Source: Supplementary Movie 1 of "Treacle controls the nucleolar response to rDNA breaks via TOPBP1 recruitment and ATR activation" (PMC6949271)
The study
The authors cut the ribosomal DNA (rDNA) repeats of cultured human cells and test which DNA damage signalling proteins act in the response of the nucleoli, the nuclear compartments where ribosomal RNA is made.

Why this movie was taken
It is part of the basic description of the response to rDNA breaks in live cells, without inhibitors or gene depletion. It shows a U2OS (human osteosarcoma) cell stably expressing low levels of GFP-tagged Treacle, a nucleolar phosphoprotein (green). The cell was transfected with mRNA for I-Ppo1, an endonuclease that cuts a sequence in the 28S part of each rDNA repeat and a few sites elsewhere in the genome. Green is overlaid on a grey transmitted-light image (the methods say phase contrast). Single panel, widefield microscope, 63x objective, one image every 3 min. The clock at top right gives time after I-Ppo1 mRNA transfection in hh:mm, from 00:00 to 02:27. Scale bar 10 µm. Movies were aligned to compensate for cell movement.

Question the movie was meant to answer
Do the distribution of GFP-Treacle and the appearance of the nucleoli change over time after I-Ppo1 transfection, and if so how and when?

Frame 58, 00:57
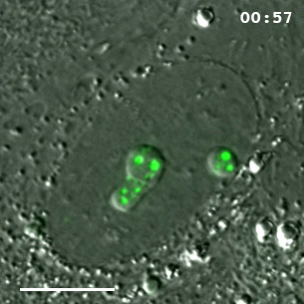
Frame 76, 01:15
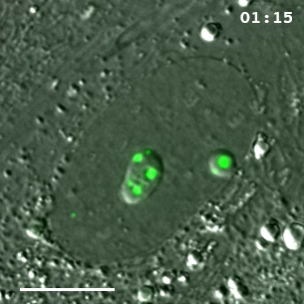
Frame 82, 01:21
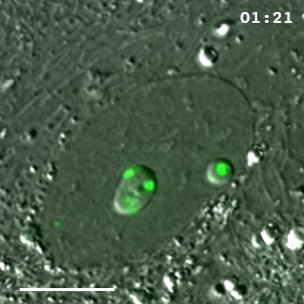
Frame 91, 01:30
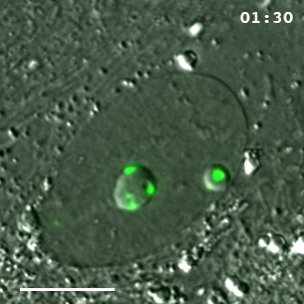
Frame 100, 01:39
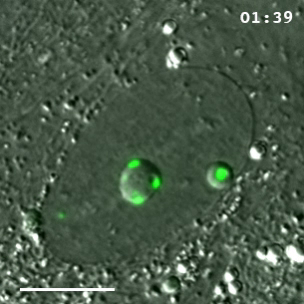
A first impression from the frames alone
An isolated Treacle focus outside the nucleoli strengthens as the nucleoli coarsen. Seen: a tiny GFP-Treacle focus is barely detectable early, strengthens from about 01:00, and is much brighter from about 01:51-01:57. It never joins a nucleolus. Nucleolar Treacle fades overall, so bleaching would work against this rise. The focus shows no visible nucleolar body around it and turns with the small nucleolus, which suggests chromatin anchoring. Established: I-Ppo1 also cuts a few sites outside rDNA, and Treacle binds rDNA and NBS1. Inference: it may be a small or previously inactive rDNA array that accumulates Treacle after cutting, an rDNA fragment, or a non-ribosomal break site. Focus drift explains single-frame dips, but explains a rise lasting over an hour less well.

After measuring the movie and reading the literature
Lone Treacle spot outside nucleoli brightens after cutting
In one filmed cell given a ribosomal-DNA-cutting enzyme, a tiny spot of the nucleolar protein Treacle that was already sitting away from the nucleoli stayed faint for about an hour, then became roughly ten times brighter and levelled off; still pictures of one further cell look similar, but what the spot is and whether cutting caused the rise are untested.

Not tested, and not testable here: whether cutting causes the rise (no live dead-enzyme cell), whether the spot is rDNA (no marker), and its depth (one plane). The claim rests on one filmed cell plus stills of a second.

Human ribosomal DNA normally lies in nucleoli, and after I-Ppo1 cutting Treacle gathers into a few caps. Here one Treacle spot sits alone near the nuclear edge. The movie has 51 real time points. The spot is present at the first, well above matched nucleoplasm positions, stays roughly level for an hour, rises about 9-10-fold in display units between 57 and 120 min, then plateaus. A slow start after 30 min is possible (p=0.06). The first reader's brightening near 01:51 is part of a gradual rise. Nucleoli shrink over the same period.

Could it be optics? A perinuclear green granule dims slightly; nucleolar pixels brighten at most 1.3-fold and the background level varies, which is too little. Focus is the serious rival: the signal dips at 30, 78 and 144 min, the spot jumps as the nucleus rotates at 78-81 min, and its distance to the nucleoli shrinks. Against this, the early spot is sharp. Blurring the late spot to the early brightness gives a half-width of 8-10 px, where 3 is measured, and wide-aperture signal rises as much. Compression could hide a faint halo, so defocus is unlikely, not excluded. In Supplementary Fig. 1b, DMSO row, a second cell's spot at the nuclear edge is barely visible at 60 min, clear at 90, bright at 120. The passages I read mention neither spot, though Fig. 1a pictures this one at 120 min.

What is it? The break response did not create it, since it was there at time 0. Treacle dots away from nucleoli also occur with dead I-Ppo1. About 18% of U2OS cells have rDNA detached from nucleoli, usually one signal (PMC7229746), so a solitary rDNA array is my leading guess (about 45%). That it is a minority feature counts against it. A Treacle body without rDNA is the main biological alternative (about 30%); a lone focus without evident TOPBP1 in Fig. 4a fits this. The NBS1 movie is no fair test.

New, as far as open papers searched show, is only the time course of one extranucleolar focus. Figs 3, 5, 6, 7 and Suppl. Figs 3-9 were not viewed. Z-stacks with cutting and dead enzyme, then rDNA FISH with UBF, NBS1 and TOPBP1, would decide.

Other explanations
1) Pre-existing Treacle body without rDNA takes up Treacle from the pool. For: dots away from NPM with dead I-Ppo1 and with ATM or ATR inhibitor (Fig. 1c), in untreated cells (Suppl. Fig. 2a), and the TOPBP1-negative focus. Against: those dots may be rDNA too. About 30%.
2) Focal plane or nuclear tilt brings a constant body into view. For: single-plane widefield; dips; jump with rotation at 78-81 min; distances to nucleoli shrink. Against: early spot sharp and narrower; wide-aperture signal rises as much; flat hour then plateau; second cell. About 15% for most of the rise; a partial contribution is likely, and compression could hide a faint halo.
3) Break at a non-ribosomal I-Ppo1 site. Against: focus already there at time 0. About 5%; growth at a pre-existing focus that happens to lie at such a site is not excluded.
4) rDNA fragment released from a nucleolus. Against: present from time 0, 80-90 px from the large nucleolus until about 110 min. About 3%.
5) Display, compression or tracking artefact. Against: granule and null positions. About 2%.

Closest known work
Nearest: PMC7229746 (opened): about 18% of U2OS cells have rDNA/DJ signal, usually single, away from nucleoli; fixed FISH, no cutting, no Treacle dynamics. Left as new: the time course of Treacle gain at one pre-existing extranucleolar focus. PMC6949271 (opened, source): fusion and caps inside nucleoli; pictures extranucleolar foci without describing growth. PMC13183679 (opened, passages): Treacle-TOPBP1 condensates and caps after I-PpoI; no growing extranucleolar native focus in the passages read. PMC11466457 (opened, passages): damaged rDNA separated from nucleoli in PML structures; later, not a pre-existing focus. PMC7515731 (opened, passages): review; caps form by FC/DFC merging. PMC6096769 (not opened, abstract): inactive rDNA can lie outside nucleoli. The key earlier I-PpoI cap paper (van Sluis and McStay 2015) did not appear in my searches and was not read.

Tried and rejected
First tracking locked on to the perinuclear granule before 80 min; discarded and redone with hand seeds, checked on a 51-panel montage. Bleaching argument from total nucleolar green rejected (area loss, saturation). Gain change judged too small. Pure defocus tested by blurring the late spot. Movie 2 inspected: only nucleolus-associated NBS1 foci grow. Not testable: dead-enzyme control, z-position, rDNA identity.

